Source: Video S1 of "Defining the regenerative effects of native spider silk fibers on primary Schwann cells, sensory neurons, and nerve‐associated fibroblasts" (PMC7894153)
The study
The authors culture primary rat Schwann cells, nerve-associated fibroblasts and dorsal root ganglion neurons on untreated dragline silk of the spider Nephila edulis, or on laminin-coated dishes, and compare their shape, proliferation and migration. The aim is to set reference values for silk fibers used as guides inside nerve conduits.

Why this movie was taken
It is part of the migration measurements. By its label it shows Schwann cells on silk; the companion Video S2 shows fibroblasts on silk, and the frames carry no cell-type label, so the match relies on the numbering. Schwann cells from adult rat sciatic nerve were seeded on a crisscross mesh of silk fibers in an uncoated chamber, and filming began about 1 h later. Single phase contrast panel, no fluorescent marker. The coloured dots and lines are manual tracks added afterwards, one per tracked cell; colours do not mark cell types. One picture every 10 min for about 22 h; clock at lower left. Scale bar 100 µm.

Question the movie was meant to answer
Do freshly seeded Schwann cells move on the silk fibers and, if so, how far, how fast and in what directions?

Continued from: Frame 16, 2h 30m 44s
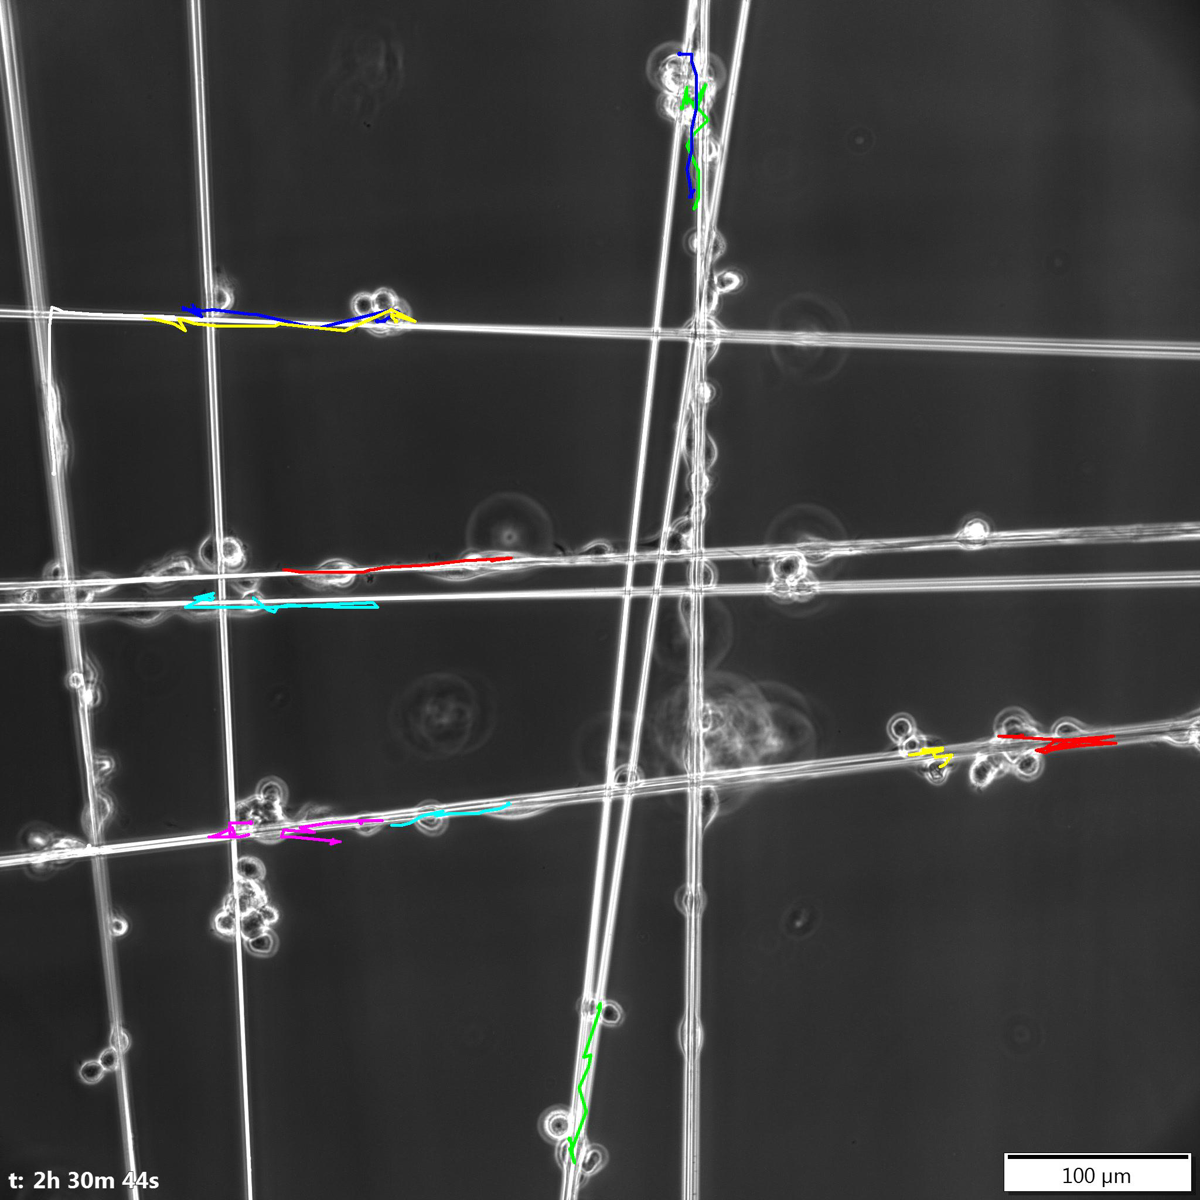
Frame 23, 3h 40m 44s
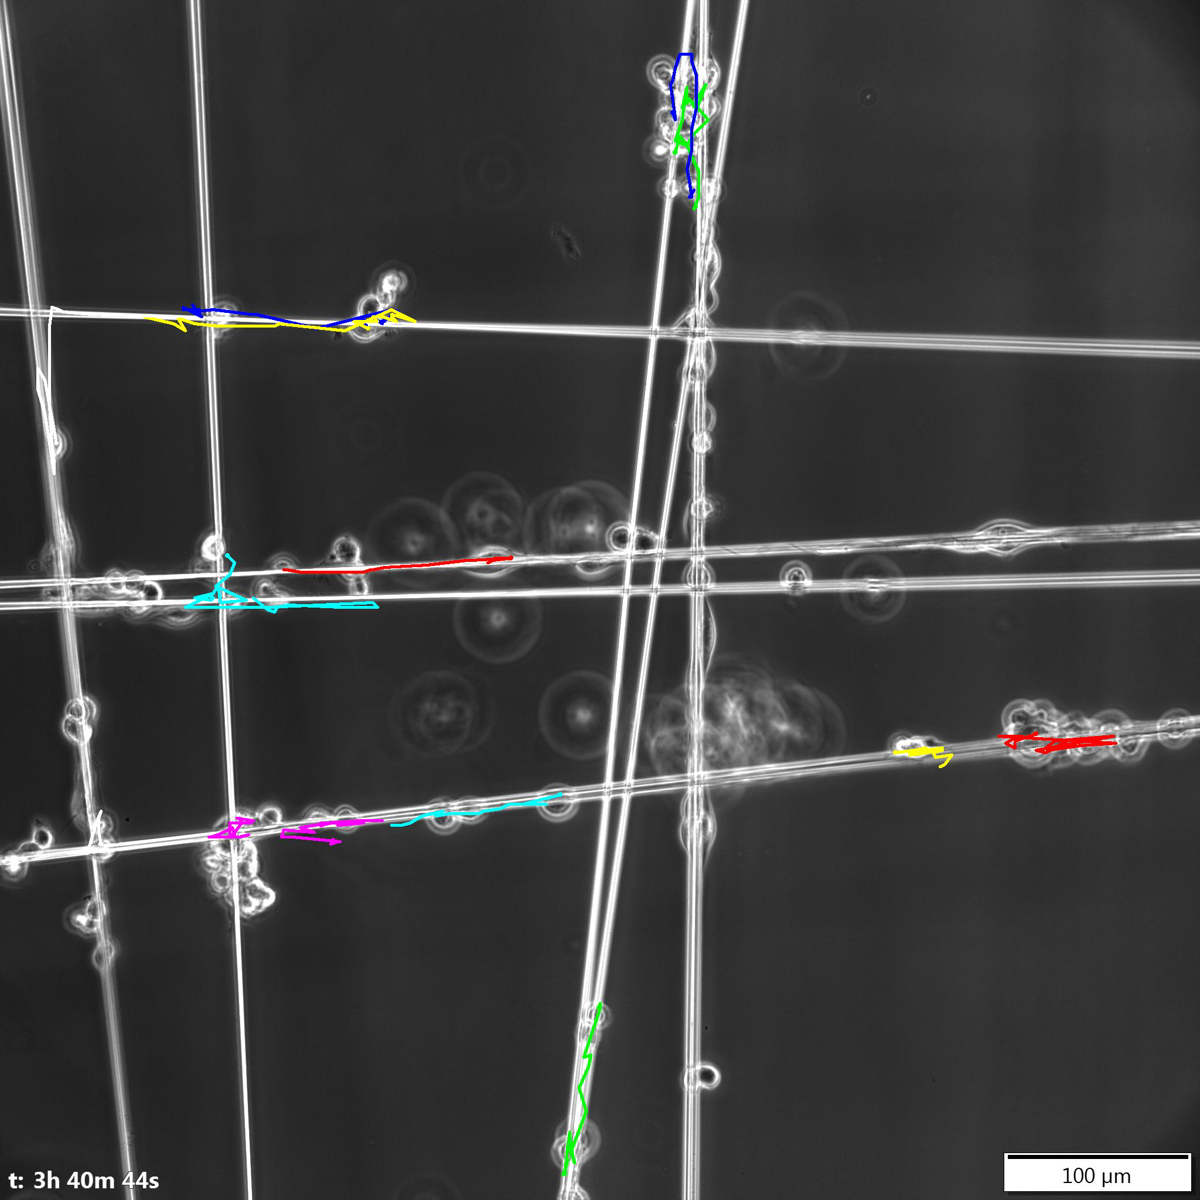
Schwann cells are rebuilding clumps as readily as breaking them. The lower left ball rejoins cells at its crossing by about 3h20, reversing the earlier split, while small bodies on the leftmost strand climb roughly 50 µm to gather with a lone cell. Conversely, the compact upper right cluster lengthens along the silk, its two tracked cells backing down about 30 to 35 µm. Cohesion and grip still compete, with no fixed direction.

The lead cell on the middle strand barely moves for 70 min, so it probably holds a stable adhesion. On the lower strand, a tracked cell gains some 28 µm. The cell that doubled back now turns about 20 µm up the crossing fiber: junctions let cells change course.

A thin, fan-shaped veil bridges the leftmost crossing until about 3h30, then disappears, so spreading remains reversible. More round bodies appear out of focus beside the middle strands; some cells have probably lost the silk, though drifting cells could look alike.

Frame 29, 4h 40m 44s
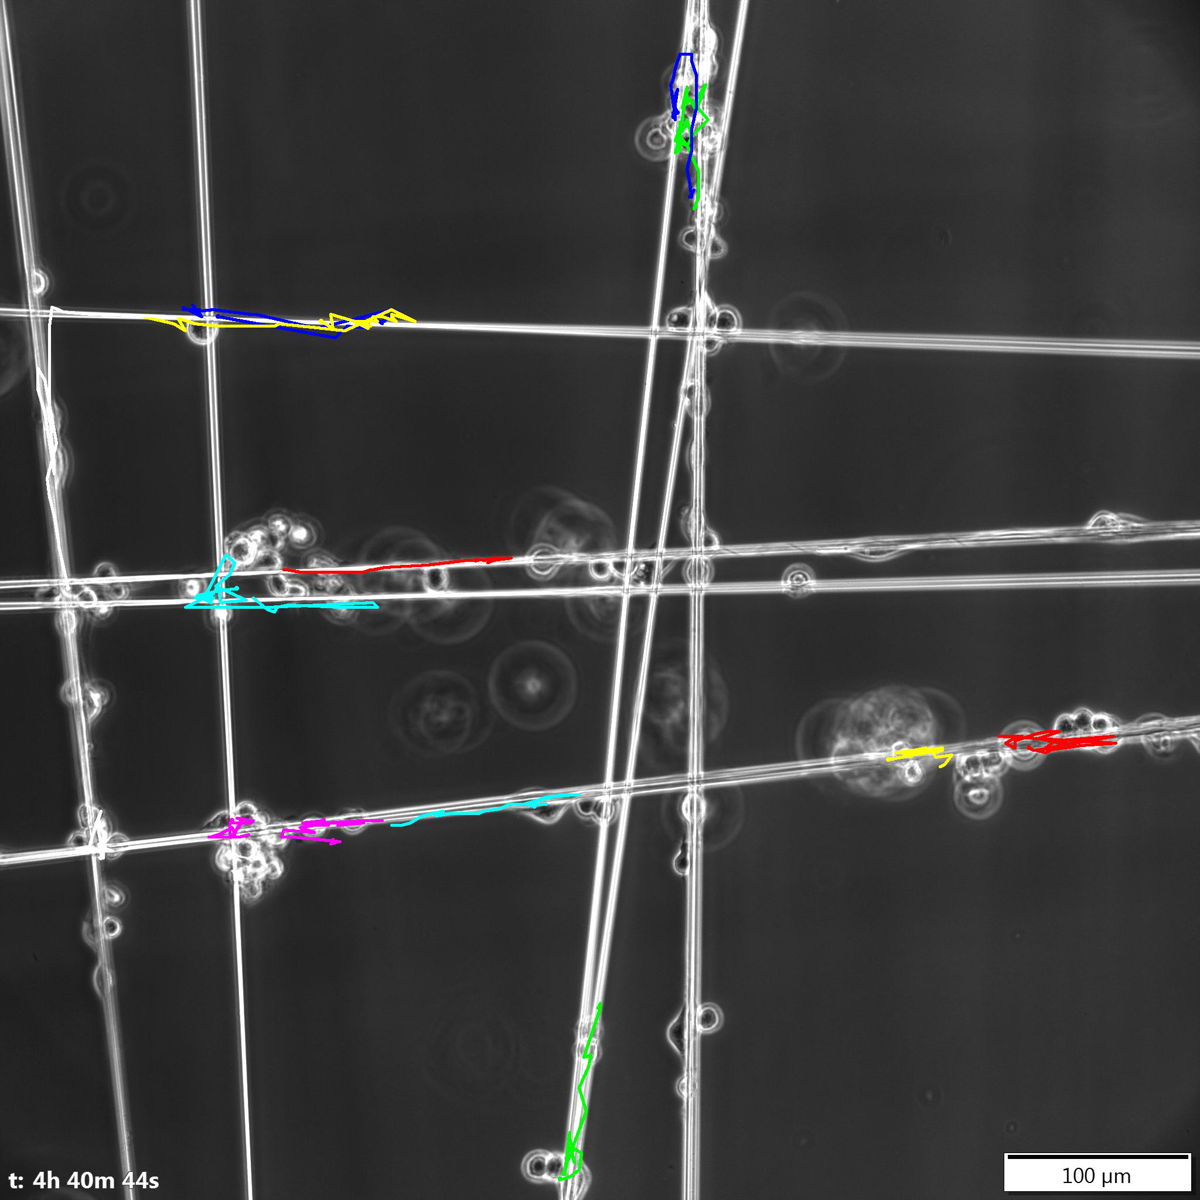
Schwann cells are still sorting between gripping silk and holding to each other, and whole aggregates can travel. The large hanging aggregate leaves the single vertical strand and shifts about 75 µm along the lower strand by 4h40, compacting into a rounder ball by about 4h20. Cell-cell adhesion and contraction probably round it; a few gripping cells may pull it, but passive drift is also possible.

Crawling continues in flat cells. The long spindle on the far middle strand resolves into two profiles that move apart, roughly 55 µm outward and 65 µm inward, with the inward one slowing. Two overlapping cells could have separated; no division is visible.

The leaning cluster on the upper left strand swings below the silk, then disappears between 4h30 and 4h40, just as a cluster appears at the middle left crossing. It may have detached and been caught there, but the transfer is not seen. The lead cell's flat profile on the middle strand is also gone, with a round body just beyond, so that adhesion was probably not permanent. The lower left clump tightens again.

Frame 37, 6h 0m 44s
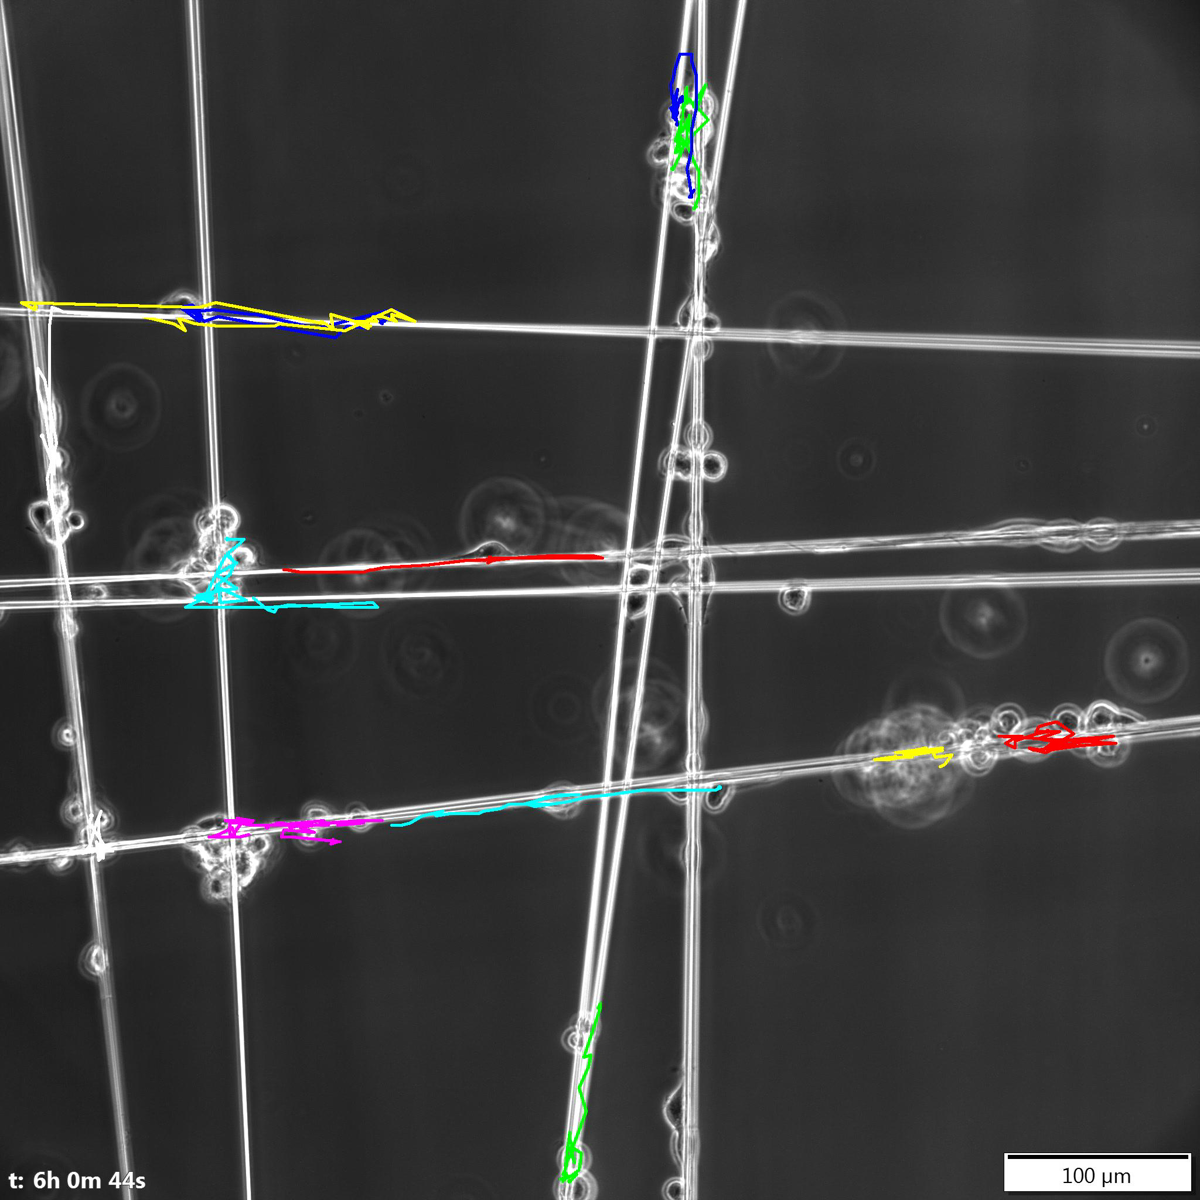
Schwann cells keep alternating between rounding and gripping, but several tracks now stop reporting single cells. The middle-strand lead track runs some 50 µm outward by 5h40 with only a defocused ball near its tip, then within 10 min jumps about 60 µm back to a low, tent-shaped cell that had followed behind. It has probably passed to another cell. At the upper left, both tracks that had lost their cluster move to the round cell already at the crossing, and one then leaps about 110 µm to the leftmost crossing in 10 min, also probably a swap.

Other cells move more clearly. On the far middle strand the separated pair comes back together: the inward cell rounds after 5h, reverses about 70 µm outward by 5h50 while flattening again, and reaches its neighbours by 6h. Its polarity and its grip are both reversible. The lower-strand lead track advances roughly 100 µm, past the slanted strands to the next vertical fiber, although round cells crowd that junction and a handover is possible. A small round group slides down that fiber, so crossings do not always trap cells.

Clumps reshape through cohesion and pull. The middle left cluster gathers onto its vertical strand, while the lower left clump widens into a wedge between two fibers, as traction on both would produce.

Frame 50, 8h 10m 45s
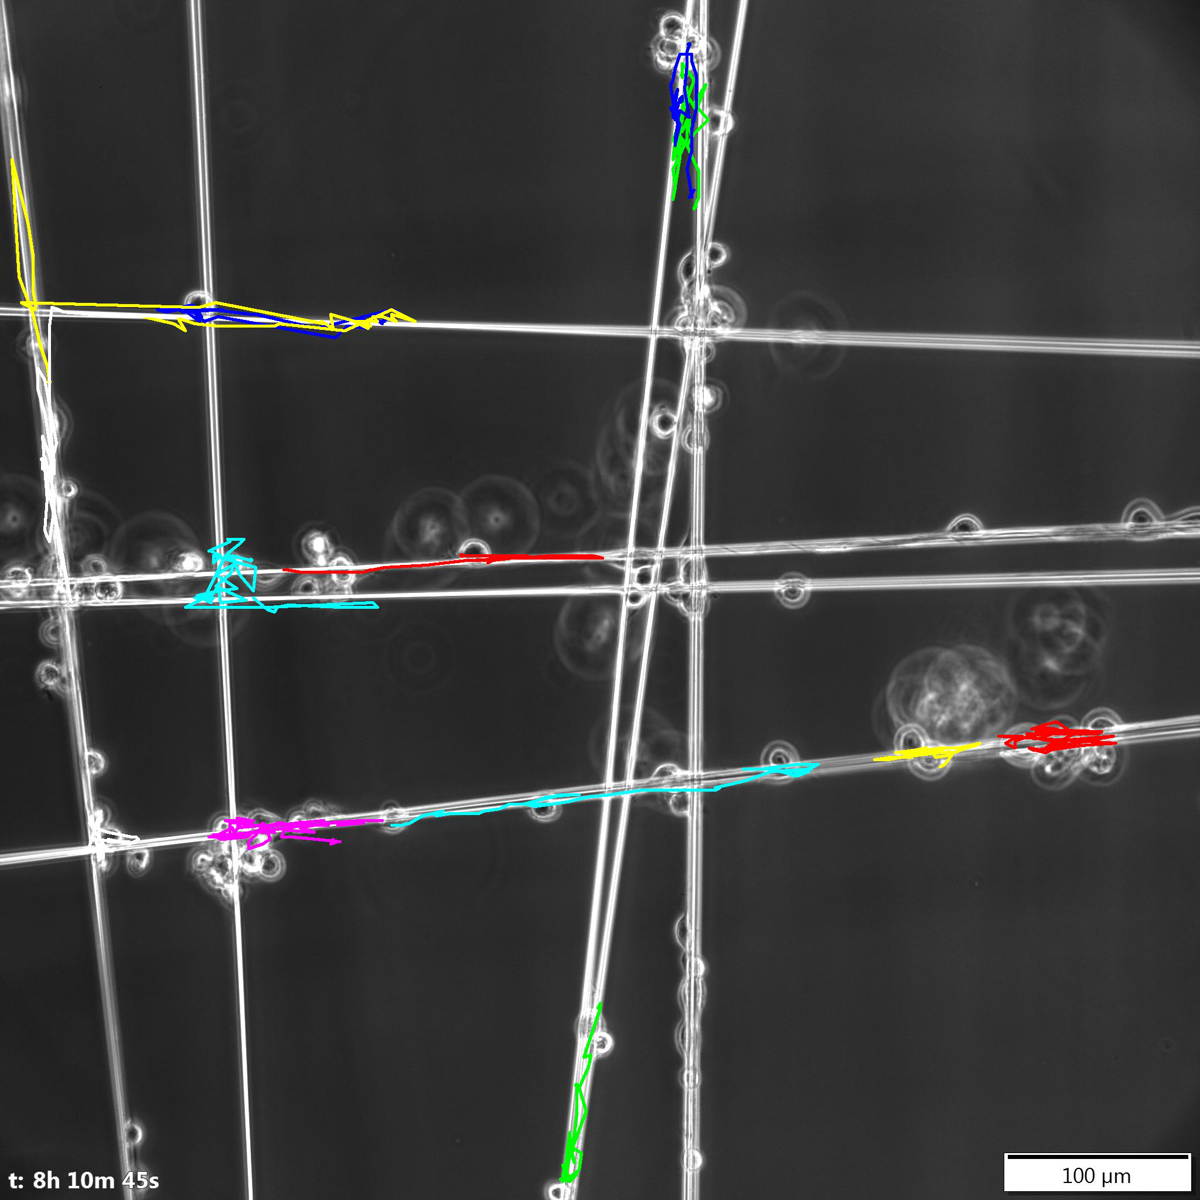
Schwann cells keep redistributing along the silk, and their clumps divide as well as gather. The upper right cluster splits: one part climbs the strands and compacts by about 7h50, while other cells collect at the crossing below. The middle left cluster loosens, and cells appear on both sides along the middle strands, so cell-cell cohesion still yields to traction or passive sliding.

The lower-strand lead cell gains about 50 µm by 6h40, then shuttles within about 30 µm, still round; it probably stays anchored without sustained protrusion. On the far middle strand, the cells that had met part again. Some move outward, while one rests as a dome until about 7h and then crawls roughly 25 to 30 µm inward, so a domed shape does not prevent travel.

The large aggregate loses contact with its right-hand neighbours around 7h and ends mostly beside the silk, exposing a round cell near the tracked position. Few cells probably anchor it.

A tracked cell on the leftmost strand reverses, covering roughly 120 µm within 40 min; passive transport or a tracking swap is possible.

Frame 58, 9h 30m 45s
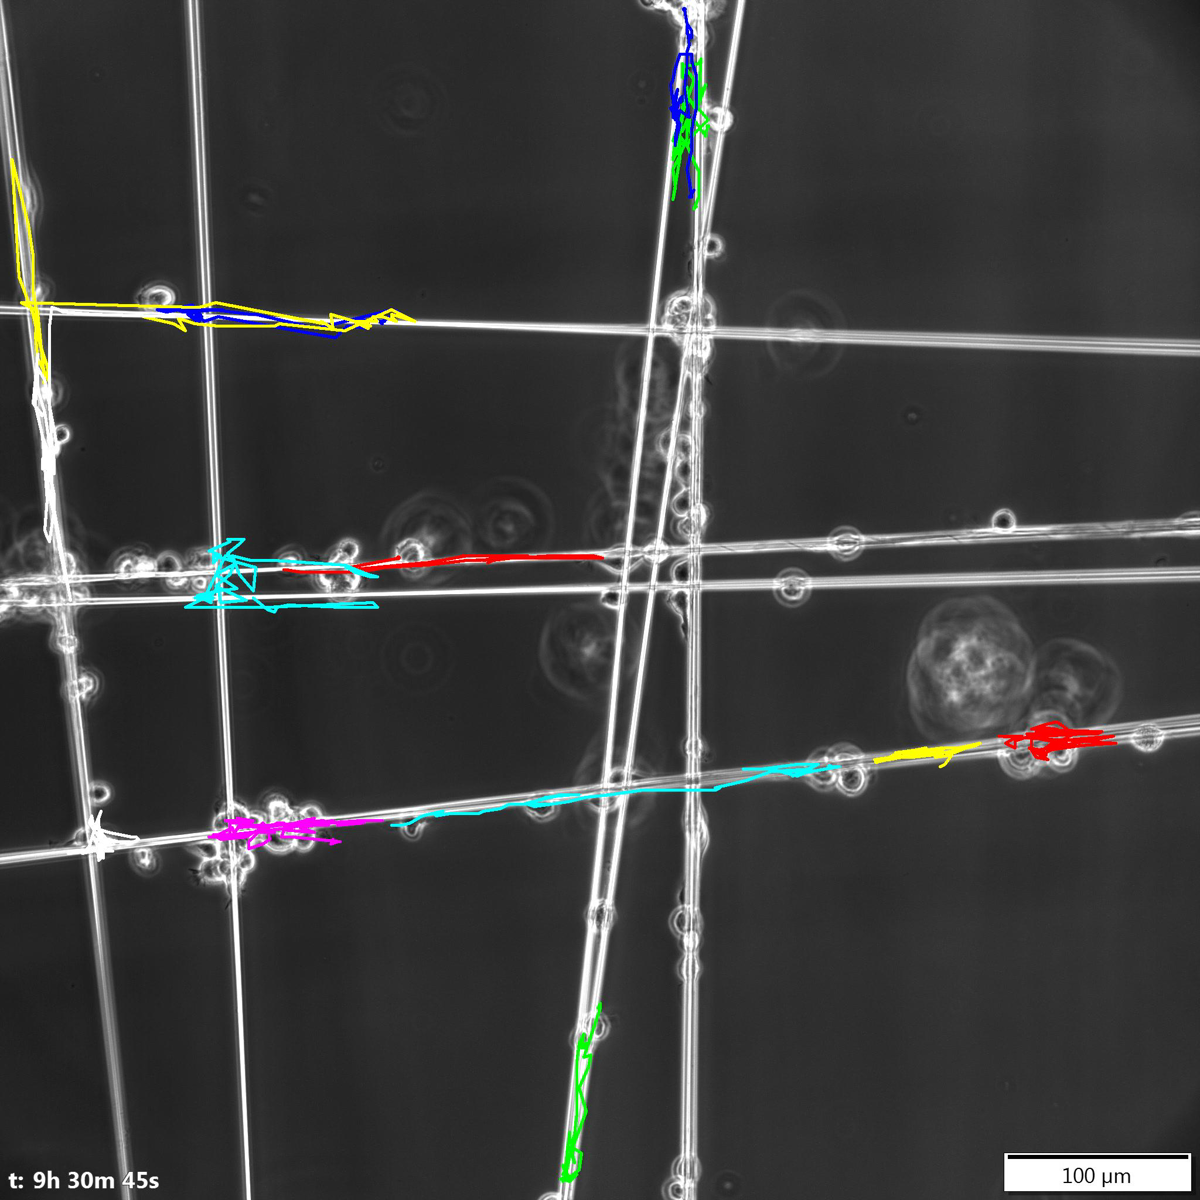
Schwann cells are again turning crossings into departure points, and separated cells are finding one another. The tracked cell that lingered at the middle left crossing moves some 65 µm outward by 8h40, most of it in 20 min, then stays beside the neighbouring cluster. Transport within a group may contribute to such a burst. The middle-strand track, now on a different cell or a returning one, also runs roughly 50 µm inward to this cluster.

The lower left clump changes from a hanging ball into a row extending along the lower strand, mostly after 9h, as traction through a few gripping cells would produce. Further out, the round lower-strand lead cell advances about 30 µm and by about 9h20 pairs with a cell approaching from the aggregate, so its hovering was a pause.

Grip remains reversible: low cells on the lower vertical strand give way to separate round bodies. On the slanted strands, a round cell probably climbs about 70 µm inward, so travel still does not require visible spreading.

